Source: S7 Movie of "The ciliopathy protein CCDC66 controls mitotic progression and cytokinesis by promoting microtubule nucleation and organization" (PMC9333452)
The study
The authors examine where CCDC66, a microtubule-associated protein linked to ciliopathies, is found in dividing cultured human cells, and use siRNA to deplete it and ask what it does during cell division.

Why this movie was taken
It is one of a set of live recordings of control and CCDC66-depleted cells used to follow the fate of individual cells. This one shows U2OS (human osteosarcoma) cells stably expressing mCherry-H2B, which labels chromosomes (red), transfected with CCDC66 siRNA; imaging began about 48 h after transfection. The grey background looks like a transmitted-light image, though the paper does not say so. Single panel, Leica SP8 confocal, 20x objective, 37°C. One image every 6 min; the caption says 16 h of imaging (12 h in the figure legend), but this file has 70 frames, about 7 h if none were skipped. No clock is evident in the first and last frames. The caption gives a 5 µm scale bar.

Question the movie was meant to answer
How do the chromosomes and the cell behave over time when a CCDC66-depleted cell enters division?

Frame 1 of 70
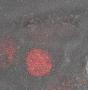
The cell at the centre is a U2OS osteosarcoma cell whose chromatin carries mCherry-H2B, a histone that stays on DNA throughout the cycle, so the label reports how compact the chromosomes are and where they go. In a normal division the chromatin condenses, the nuclear envelope breaks down, the cell rounds up, and spindle microtubules capture kinetochores and gather the chromosomes into a metaphase plate. The spindle assembly checkpoint holds off anaphase until kinetochores are attached, a stage that usually takes well under an hour or so in cultured human cells. CCDC66 binds microtubules, and this cell was treated about 48 h earlier with siRNA against it, so the movie asks whether chromosome alignment, segregation, cytokinesis and survival still work without it. Depletion in this particular cell is assumed, because nothing here reports the protein.

At present the cell appears to be in interphase, perhaps late G2 or very early prophase: H2B fills one broad, smooth-edged, roughly oval nucleus, with no plate or separate chromosome masses, and the transmitted-light image shows no clear rounded cell border. The mottling inside the nucleus cannot be read as condensation, since compression blocks produce similar texture. A neighbour's nucleus alongside is dimmer, probably from lower expression or a different focal height.

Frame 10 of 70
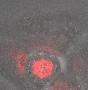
The cell has entered mitosis and is in prometaphase, with chromosomes condensed but not visibly lined up in a plate. The nucleus was still smooth and diffuse, only somewhat smaller and rounder, at about 12 min. One frame later H2B was much brighter and the outline had become irregular and notched, as expected when condensin and Cdk1 activity compact the chromatin. Envelope breakdown probably fell close to this step, though no envelope marker shows it. Within another frame or so the cell rounded up, drawing in its edges to a refractile rim as cortical tension and internal pressure rose.

The chromosomes then formed a ring around a darker centre, which has since partly filled in. Such a rosette is usual in early prometaphase, when chromosomes surround the forming spindle. About 36 min after condensation appeared, the mass remains broad and ragged, with no anaphase. That could be slow congression without CCDC66 or a plate seen end-on, and it is not yet clearly beyond a normal duration.

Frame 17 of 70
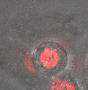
The cell is still held in a prometaphase-like state, about 78 minutes after its chromosomes condensed. H2B remains in one broad, lobed mass that never narrows to a bar or splits, and the cell stays round inside a clearer rim. Its knobbly outline shifts from frame to frame and the dim centre comes and goes, so the chromosomes are probably still being moved by microtubules without any sustained change in arrangement.

This is now longer than mitosis before anaphase usually lasts in U2OS cells, which suggests an active spindle assembly checkpoint. Poor congression or kinetochore attachment without CCDC66 would explain it, as would a defective spindle. A plate viewed along the spindle axis could also look like this, so misalignment is not proven, but the delay does not depend on viewing angle.

A neighbour below brightens sharply in the latest frame and may be condensing its chromatin, though a focus change could contribute.

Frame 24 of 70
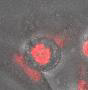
The cell remains arrested before anaphase, now about two hours after its chromosomes condensed. H2B still forms one compact, knobbly mass whose outline changes from frame to frame, but it neither narrows into a lasting bar nor separates. The cell also stays round, so there is no sign of mitotic exit. The checkpoint is probably still restraining APC/C, which would preserve cyclin B1 and the cohesion between sister chromatids. The arrest suggests that some kinetochores still lack stable attachment, as expected if spindle microtubules work poorly without CCDC66. An end-on plate remains possible, but the spindle would have had to keep nearly that orientation throughout.

The whole cell shifts slightly, while elongated, dimmer nuclei of neighbours lie along its flanks, consistent with spread interphase cells packed around it.

The neighbour below gained a rounded rim around its bright chromatin before leaving view, which strengthens the earlier reading that it was entering mitosis.

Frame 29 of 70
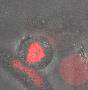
The cell is still arrested, about two and a half hours after its chromosomes condensed, and the spindle assembly checkpoint is probably still active. The cell remains round, and the H2B mass stays single and near its centre, so neither anaphase nor slippage out of mitosis has begun.

The chromosome mass has changed outline, from roughly round and knobbly to a three-sided wedge in the latest frame. Chromosomes being pulled and pushed by an unsettled spindle, or a spindle tilting inside the round cell, could each produce this. A three-cornered mass can also come from a multipolar spindle, but one frame without a pole or tubulin marker cannot establish that. If the new outline is a real reorientation, a plate that has simply stayed end-on becomes a weaker explanation for the delay.

A large, dim, smooth neighbouring nucleus now in view looks like interphase, as does the elongated nucleus still pressed along the cell's flank.

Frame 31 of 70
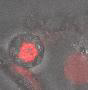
The cell is still arrested before anaphase, about 2 h 40 min after its chromosomes condensed, but the chromosome mass keeps being remodelled. The three-sided outline was not confined to one frame: six minutes later H2B formed three blunt lobes, and it has now become a rounder, knobbly mass with a slightly dimmer centre.

Chromosomes moving on unstable microtubule attachments, or a whole spindle tilting or turning, could change the outline this fast. The three lobes fit a briefly multipolar arrangement that then collapsed or turned out of view, but they could equally be a few poorly aligned chromosomes seen in projection. The return to a rounder shape means the wedge was not a lasting reorientation, so it counts less against an end-on plate than I suggested.

The round cell has shifted away from the large interphase neighbour, as loosely attached mitotic cells often do. It shows no furrow, flattening or blebbing, so neither exit nor death has begun.

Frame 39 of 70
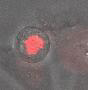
The cell is still arrested, now about three and a half hours after its chromosomes condensed, far beyond an ordinary U2OS prometaphase. H2B stayed in one bright mass that lengthened into a blunt oval for a few frames, rounded up again, and now has a notch in one side. The oval could be partial congression or a tilted plate, but it never thinned into a bar and did not last, so the chromosomes reached no stable alignment visible here. The notch may separate chromosome groups, although compression sharpens its edges and one frame cannot show a multipolar spindle.

The smooth, round cortex and condensed chromatin suggest that Cdk1 activity is still high, probably because unattached kinetochores keep the checkpoint on. In other cells, arrests this long can end in slippage, death or cohesion fatigue; none is evident here.

Neighbouring interphase nuclei dimmed together while this taller cell stayed bright, probably through a focus shift rather than loss of H2B.

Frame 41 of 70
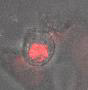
The cell is still arrested, about 3 h 40 min after its chromosomes condensed, but its cortex and the position of its chromosomes may be starting to change. H2B remains one bright, compact mass with no anaphase split. The notch I raised as a possible gap between chromosome groups was gone six minutes later, so it does not indicate lasting separation.

The chromosome mass now lies close to one side of the cell, while on the opposite side the smooth rim has become indistinct and the cell looks longer. Poor anchoring of the spindle by astral microtubules could let the chromosomes drift off-centre. Equally, uneven cortical contraction could push out cytoplasm on the far side, as happens in early blebbing or a failing attempt to exit mitosis. The cell also moved during this interval, and compression blurs that edge, so one frame cannot settle it. No furrow, chromatin decondensation or fragmentation is evident, so neither exit nor death is established.

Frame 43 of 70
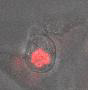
The cell is still arrested, about 3 h 55 min after its chromosomes condensed, and the off-centre position of its chromosomes has now held for three frames. H2B remains bright, compact and undivided near one end of an oval cell, while the other end is filled with chromosome-free cytoplasm. The rim there is smooth and continuous again, so the blurred edge I considered as possible blebbing was more likely focus or compression.

A spindle poorly centred by astral microtubules and cortical dynein could leave the chromosomes displaced, which is plausible if CCDC66 loss weakens those microtubules. The cell elongating, or tilting so that we see it from another side, could give the same picture. The mass now bulges toward both ends of the cell, but its straight flanks follow compression blocks, so this cannot be read as a plate or as separating chromosomes. Without a furrow, chromatin decondensation or fragmentation, neither exit nor death has begun.

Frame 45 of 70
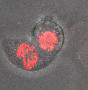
The arrested cell has still not divided about 4 h 5 min after its chromosomes condensed, while beside it a neighbour seems to be entering mitosis. In the arrested cell, H2B is again one broad, roundish mass with no split, and it sits nearer the middle of a rounder cell. The off-centre position I linked to poor spindle centring therefore did not persist, so tilting or a change of cell shape is at least as good an explanation.

The neighbour first showed two dim, separate patches of H2B. Within six minutes these gave way to a much brighter, notched, ring-like mass, inside a broad cell with a newly sharp, curved edge. Its chromatin is probably condensing as Cdk1 activity rises. The patches lie where one long nucleus was pressed along the arrested cell's flank about an hour and a half earlier. They may therefore be two lobes of a single bent nucleus, cut by the focal plane, or two nuclei sharing one cytoplasm. A lobed nucleus would condense into a notched ring as readily as a binucleate pair, so the pattern does not decide between them. The neighbour's rounding probably pushed the arrested cell aside.

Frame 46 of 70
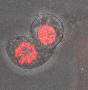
The neighbour has now gathered its chromatin into one mass and is probably in prometaphase. The notch between its two H2B groups has filled in, and together they form a single broad, ragged mass with a dimmer centre, much like the rosette the arrested cell showed early on. Its border has also drawn into a tighter, rounder outline. Once the nuclear envelope breaks down, one spindle can collect all the chromosomes in the cytoplasm, which is probably what happened here within six minutes. Two cells overlapping in projection are now less likely, since no boundary shows between the groups.

A merging mass is expected from a binucleate cell and from a single lobed nucleus alike, so it does not tell them apart. A binucleate cell would usually carry doubled chromosomes and extra centrosomes. Its H2B covers only about a quarter more area than the arrested cell's, which gives no sign of doubling, though the signal is too near saturation and the view too flat to count DNA.

The arrested cell is unchanged in state about 4 h 10 min after condensation: still round, with one compact, undivided chromosome mass. Its small shift probably reflects the neighbour rounding against it.

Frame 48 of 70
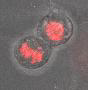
The neighbour is now gathering its chromosomes toward a metaphase-like arrangement, only about 20 minutes after its chromatin brightened. Its ring-like mass first lost the dim centre, then within six minutes became a thick, kinked band across the cell with chromosome-free cytoplasm on both sides, while the cell finished rounding. Kinetochore microtubules and chromokinesins are probably driving this congression, though a whole spindle turning edge-on would add to the change. The band is uneven, and faint signal beside it may be an unaligned chromosome or compression. The bend could reflect extra poles, as a binucleate origin would allow, but anaphase seems unlikely because the two parts remain joined.

The arrested cell still holds one broad, undivided mass about 4 h 25 min after condensation. Its neighbour shows that a band can be recognised at this resolution, and that siRNA treatment has not blocked congression equally in every cell, perhaps because depletion varies.

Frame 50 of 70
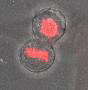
The neighbour has brought its chromosomes into what looks like a metaphase plate, about half an hour after its chromatin brightened. Its kinked H2B band straightened over two frames into one continuous bar with clear cytoplasm on both sides, and the faint signal beside it did not persist. Balanced pulling on paired sister kinetochores probably holds the bar together, and its straightening weakens my suggestion of extra poles, though it does not exclude clustered ones. The bar turned as the two touching cells swung around each other in the same direction by a similar amount, so the cells probably rolled as a pair, with little need for spindle rotation inside the neighbour.

The arrested cell remains before anaphase at about 4 h 35 min. Its chromosomes form a rounder disc, briefly with a slightly dim centre, which fits either a rosette or a plate seen end-on. Even with the plate reading, the neighbour's fast alignment makes this long arrest stand out. Neither cell shows anaphase or a furrow.

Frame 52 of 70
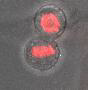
Both cells are still held before anaphase, but with different chromosome arrangements. The neighbour keeps its H2B in one continuous bar, about 40 minutes after its chromatin brightened, so its metaphase-like alignment has lasted several frames. Kinetochore fibres are probably holding the plate under balanced tension while the checkpoint finishes silencing. The bar has kept its length and thickness to within several per cent since the last note, and no gap has opened along it, so the sisters show no sign of parting. A small bump at one end could be a loosely aligned chromosome or compression. The pair's small continued turn again carries the bar with it, supporting rolling of the cells together.

The arrested cell, about 4 h 50 min after condensation, again shows a dimmer centre in its single broad mass, now with one blunt corner. A rosette around the spindle or an end-on plate still fits both features. Its smooth, round cortex and compact chromatin give no sign of slippage or death.

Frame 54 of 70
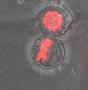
The neighbour's metaphase spindle is probably turning inside its cell, about 54 minutes after its chromatin brightened. Its H2B bar swung by roughly 30° per frame, from lying along the contact with the arrested cell to pointing one end at it, while the line joining the two cells barely changed. My rolling-pair explanation therefore does not account for this turn. Cortical dynein pulling on astral microtubules can rotate a spindle this way, and continued turning could mean weak anchoring without CCDC66, although the rounded cell spinning in place would look similar. The bar remains joined, now off-centre; the small notch at its free end could be compression. Anaphase has not begun.

The arrested cell keeps its broad, undivided chromosome mass with a mottled centre, about five hours after condensation. Its side away from the chromosomes has become grainy and uneven. This may be early cortical blebbing, but focus could contribute, and its chromatin is neither fragmented nor decondensed, so death or slippage is not established.

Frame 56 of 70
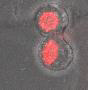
The neighbour's metaphase plate has probably tipped toward the viewing axis, so the spindle or the whole round cell is now turning in depth. Its H2B stayed a narrow bar in nearly the same orientation for six minutes, then became a broad oval of similar length by about 66 minutes after its chromatin brightened. A disc-shaped plate seen obliquely would look like this. Sisters beginning to part, or chromosomes scattering from the plate, would also thicken it. However, there is no clear gap or furrow, so anaphase is not established. The chromosomes remain off-centre, which fits weak astral anchoring but also a tilted cell.

If tilt is right, this movie shows that a plate can pass for a broad mass, which keeps the end-on reading alive for the arrested cell. That cell is unchanged about 5 h 10 min after condensation, its compact chromosomes still in one mass. Its grainy side is smoother and its rim intact, weakening my suggestion of blebbing.

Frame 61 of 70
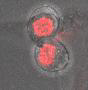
The neighbour has now also failed to reach anaphase on a normal schedule, about 96 minutes after its chromatin brightened, and it no longer shows a metaphase bar. Its H2B narrowed once more six minutes after the last note, then broadened over the next frames into a blunt, off-centre mass. A notch appeared briefly, but no gap or furrow followed. The brief narrowing favours a tilting plate over sisters parting, but the sustained breadth could also mean chromosomes are losing alignment. Either way, the checkpoint probably remains on or has been reactivated, so early congression did not guarantee prompt division. If this cell began as binucleate, extra poles could contribute alongside CCDC66 loss.

The arrested cell still holds one round, mottled chromosome mass about 5 h 40 min after condensation. Its chromosome-poor crescent of cytoplasm moved gradually from its flank to the side facing away from the neighbour, while the pair's axis barely changed. The cell is probably turning in place, though local cortical bulging is possible. Neither cell shows chromatin decondensation or fragmentation.

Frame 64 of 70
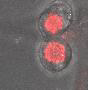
The neighbour's chromosomes have opened into a broad disc with a dim centre, about 114 minutes after its chromatin brightened, so it too remains before anaphase. Its blunt, off-centre H2B mass became round within six minutes and then moved nearer the cell's middle. The disc is about as wide as the earlier mass was long, which fits a metaphase plate turning face-on, with chromosomes around a spindle-filled centre. That makes my suggestion of lost alignment less necessary, although a relapse to a prometaphase rosette could look the same.

The arrested cell changed more, about six hours after condensation. Its round chromosome mass became notched and angular, then smaller and roughly diamond-shaped, while the cell lengthened and its chromosome-poor side bulged outward with coarse, bright granules. Spindle rearrangement or tilt could reshape the chromosomes. The mass covers about 14% less area than at the last note, but it was no larger two hours ago, so the chromatin itself need not be tighter. The unsettled cortex could be early blebbing before death. H2B has neither fragmented nor decondensed, and no furrow is evident, so its fate is still open.

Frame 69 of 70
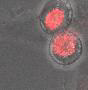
Both cells remain before anaphase almost at the end of this recording, about 6 h 30 min after condensation in the arrested cell and 144 minutes after the neighbour's chromatin brightened.

The arrested cell's chromosomes did not keep compacting. The diamond became rounder, then a larger notched mass, and is now a slanted oval without a gap. Renewed spindle movement or a tilting plate could explain this, and the regained size weakens my suggestion of early death. Its chromosome-poor side still bulges, but without spreading blebs.

The neighbour's H2B has stayed a broad, dim-centred disc for half an hour, lately grainier and somewhat wider. A plate held face-on or a prometaphase rosette fits; widening hints at loosening chromosomes, perhaps from cohesion fatigue. However, the haze along one edge probably includes an interphase nucleus the cell has moved against, and focus could soften the rest.

Persistent checkpoint signalling probably holds both cells, consistent with faulty spindle attachments without CCDC66. Their final fates are not shown so far.

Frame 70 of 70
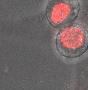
Both cells end the recording still in mitosis, about 6 h 36 min after condensation in the first cell and 150 minutes after the neighbour's chromatin brightened. The first cell keeps a compact, slanted oval of H2B with no split. Its chromosome-poor side now has a smoother, less bulging rim, which further weakens early blebbing. The neighbour's H2B remains broad, but its dim centre is less distinct. Loosening chromosomes could even out the signal, as could a focus change or compression, which squares off the lower edge. The cell is still round, so slippage is not established. The two cells shifted together with little change in their arrangement.

Overall, the movie shows a very long delay before anaphase, consistent with CCDC66 loss impairing spindle attachments and keeping the checkpoint active. The neighbour's early bar suggests that congression can occur without prompt segregation. Without spindle, checkpoint or CCDC66 markers, or a control here, the cause remains inferred, and neither cell's fate is shown.

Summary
In mitosis, spindle microtubules capture kinetochores and align the chromosomes, and the spindle assembly checkpoint holds off anaphase until attachment is complete. Here the central cell condensed its chromatin at about 18 min, rounded up within another frame or so, and then stayed in mitosis until the recording ended at 6 h 54 min. Its H2B remained one broad mass that repeatedly changed outline (wedge, three lobes, oval, diamond) without forming a lasting bar or splitting. The chromosomes were therefore probably still being moved by microtubules while checkpoint signalling persisted.

A neighbour brightened its chromatin at about 4 h 24 min. It gathered its chromosomes into a bar within about 30 min, then turned or lost that bar, and was still undivided 150 min after brightening. Neither cell showed a furrow, decondensation or fragmentation. Impaired spindle attachment after CCDC66 loss would explain both delays, but CCDC66, spindle and checkpoint were unlabelled. The times assume no skipped frames.

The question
The movie answers this partly. It clearly shows that a CCDC66 siRNA-treated cell can enter mitosis, condense its chromosomes and round up, yet not reach anaphase for about 6 h 36 min (smooth nucleus in frame 1; condensed, undivided chromosomes in frames 10, 31, 54 and 70). In the study's companion recordings, at the same stated frame interval, a control cell separated its chromosomes about 24 min after condensation first showed, and a CCDC66-siRNA cell that divided normally took about 48 min. Against either, both cells here are strongly delayed, and the response to siRNA clearly varies between cells. The neighbour shows that a bar-like alignment can form (frames 50 to 54) without prompt anaphase.

Whether the first cell's chromosomes are misaligned or form a plate seen end-on is unresolved. Eventual division, slippage or death is not shown. Another companion cell, also treated with CCDC66 siRNA, began blebbing only after nearly seven hours in mitosis, so death after this recording ends cannot be excluded. One control cell and no CCDC66 signal here mean the arrest is consistent with depletion but not proved to come from it.

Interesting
1. The neighbour lost its bar after alignment (frames 54 to 64). This could be a plate tilting face-on, or chromosomes scattering through weak attachments or cohesion fatigue. In other human cells, a prolonged metaphase can end in such scattering, followed by rotation of the spindle (PMC3149067). Here the turning began while the bar was still narrow, so I slightly favour tilting, with low confidence. Z-stacks with kinetochore and tubulin markers would distinguish these, and Mad2 imaging would show whether the checkpoint was reactivated.

2. The neighbour's bar swung by roughly 30° per frame around frame 54 while the pair's axis barely changed. The bar's turn is fairly clear; whether the spindle or the whole cell turned is not. Poor astral anchoring is a guess. Labelling astral microtubules and cortex, with siRNA-resistant CCDC66 rescue, would test it.

3. The neighbour's chromatin showed as two dim patches just before it condensed into one notched ring (frames 44 to 46). About an hour and a half earlier one long nucleus lay in that place, so a single bent, lobed nucleus and a binucleate cell both fit. A lobed nucleus in a companion CCDC66-siRNA recording condensed through a similar horseshoe. Earlier cytokinesis failure caused by depletion is therefore only a guess. Tracking from before transfection with membrane and envelope markers, counting centrosomes, and comparing nuclear shape in control cells would test this.

